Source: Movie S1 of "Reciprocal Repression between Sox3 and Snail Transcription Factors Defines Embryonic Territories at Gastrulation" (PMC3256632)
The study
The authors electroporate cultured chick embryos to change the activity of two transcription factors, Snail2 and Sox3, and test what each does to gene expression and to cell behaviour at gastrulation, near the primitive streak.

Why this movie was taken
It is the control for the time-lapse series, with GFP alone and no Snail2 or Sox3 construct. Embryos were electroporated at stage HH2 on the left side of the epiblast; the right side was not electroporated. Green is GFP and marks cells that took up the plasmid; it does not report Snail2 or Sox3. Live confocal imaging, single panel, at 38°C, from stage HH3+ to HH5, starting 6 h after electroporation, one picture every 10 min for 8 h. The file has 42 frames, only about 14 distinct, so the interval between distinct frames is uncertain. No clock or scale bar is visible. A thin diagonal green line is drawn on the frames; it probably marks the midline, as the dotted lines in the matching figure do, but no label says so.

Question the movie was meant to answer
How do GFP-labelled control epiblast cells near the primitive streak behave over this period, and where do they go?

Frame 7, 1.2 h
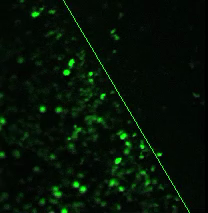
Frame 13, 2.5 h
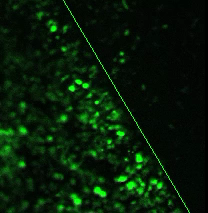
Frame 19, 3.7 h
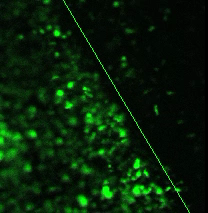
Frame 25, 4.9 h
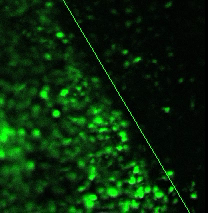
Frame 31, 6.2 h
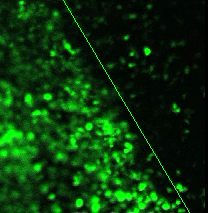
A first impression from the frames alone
Stray-labelled contralateral cells may run their own converge-then-leave cycle, later than the electroporated side. The faint contralateral pair visible from about 1.2 h closes slightly on the drawn line until about 3.7 h. Cells at that place then move away. The brightest contralateral cell appears beside the pair at 4.3-4.9 h and leaves at roughly one cell diameter per distinct view. If it descends from the pair, its outward path needs no midline crossing: a few right-side epiblast cells labelled from the start could converge, ingress and leave on their own side. The turn would come about 1.5-2 h after the first left-side turns at 2.1-2.5 h. This weakens the use of outward contralateral cells as evidence of crossing. Identity across the sparse views is inferred and the early approach is small.

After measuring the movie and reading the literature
Stray right-side cells approach the midline, then leave
In one control chick embryo, two stray-labelled cells on the supposedly unlabelled right side edged about one cell width towards the midline and then moved back outwards, but their side of origin is untested and the bright cell linked to them probably did not come from them.

First, what fails or is missing. No test in this one-colour file can tell a right-side native from a cell that crossed earlier; depth and the true streak are unmarked; and none of four other raw movies shows the full sequence.

During chick gastrulation, epiblast cells on both sides move to the streak, dive in and spread sideways. This embryo was electroporated on the left, yet some green cells lie on the right from the first view. Do they run their own cycle?

Two of five followed right-side objects, the pair, do approach and then leave. Their distance to the drawn line falls from about 26.6 px at f7 to 18.4-20.7 px at f16, and rises after f19. A third approaches but leaves by under 3 px, a fourth is seen only from f16, and the bright cell is seen only leaving. The right-side pattern as a whole reverses at f16-19, although its f1-7 steps point outwards. The approach is about one cell diameter, while both sides share about 11 px per view of axial motion. Closing between the sides is real because they move in opposite directions; the right side's share is not fixed.

The lineage claim is weaker. When the bright cell appears at f22, both pair members are still there, and signal is not conserved as in a division. Run backwards, it meets a blurred blob 18 px from the line at f19, less surely a spot at 11 px at f16. At the f19-22 step only 33% of right-side spots had a well-predicted partner, so neither descent nor crossing is settled.

Other movies are mixed. With Snail2, right-side cells close on the streak in 11 of 11 blocks, and never reverse. With DN-Sox3, the right starts nearly dark and outward cells appear late, which suits late arrival. With Sox3, which largely blocks ingression, right cells still move outwards, so outward motion is not proof of ingression. The rescue movie is nearly empty on the right.

Figure 4 and Movie S2 track left cells only, and the supplement has nothing on this. Two-sided convergence and outward migration are known. A later right-side turn rests on one pair and an uncertain clock.

Verdict: partly confirmed for the pair, unlikely for the bright cell's descent. What remains is a caution for this movie: right-side green cells here are not by themselves evidence of crossing.

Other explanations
(a) Drift or a displaced true midline produces the approach: about 0.3. For: about 11 px/view shared axial motion; line fixed on the frames; no fixed landmark. Against: the left side moves the opposite way across the line. It does not explain the later separation from the left labelled edge. (b) The bright cell is a left-derived crosser: about 0.25. For: back-extrapolation runs towards the line; right-side counts rise eleven-fold; S9 has late outward cells beside an initially dark right side. Against: no object was followed across the line; the links have residuals of about 6 px and the step is the least reliable of those tested. (c) It is a right-side cell entering focus or brightening: about 0.45. For: blurred at f19, sharp at f22; signal 3298 to 9449. Against: no depth data. (d) It is a daughter of the lower pair member: about 0.15. For: 6.9 px apart at f22. Against: summed signal 2.8 times the parent. (Rivals b-d concern the bright cell and exclude each other; the rest is unassigned.) (e) The right cells are already mesoderm, so the reversal is not ingression: about 0.25; outward right-side cells also occur in S5, where Sox3 largely blocks ingression, so outward motion alone is not proof of ingression.

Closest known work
Nearest, PMC4029171 (opened, passages read): epiblast cells beside the streak move straight into it from both sides, and ingress; same convergence. PMC3394114 (opened, passages): cells then move out of the streak on trajectories set by axial level; same leaving phase. PMC7511600 (opened, passages): reviews both. PMC3256632 (opened): same movie, left cells only. PMC3521730 (opened, passages): streak-labelled heart progenitors move out bilaterally; labels the streak, so does not separate sides. PMC11831138 (abstract only): early left-right flow differences, not this stage. What is left as new: only the caution, for this one movie, that right-side GFP cells are present from the first view and so cannot be assumed to be crossers.

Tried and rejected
Joining the bright cell to the pair: not kept. Tracing it to the left side: stops at faint spots d 6-18, undecided. Left near-line flow after about f25 (0.2, 9.4 px) looked like lock-on to line residue; not used. Threshold front detection in S3 and S5 was unreliable; replaced for S3 and S9 by correlation against the streak edge, not redone for S5. S9 right-side values before about f61 not used, right side almost empty. Searches gave no direct test of midline crossing. Needed but impossible here: full-rate z-stacks, an independent streak marker, two-colour side labelling.

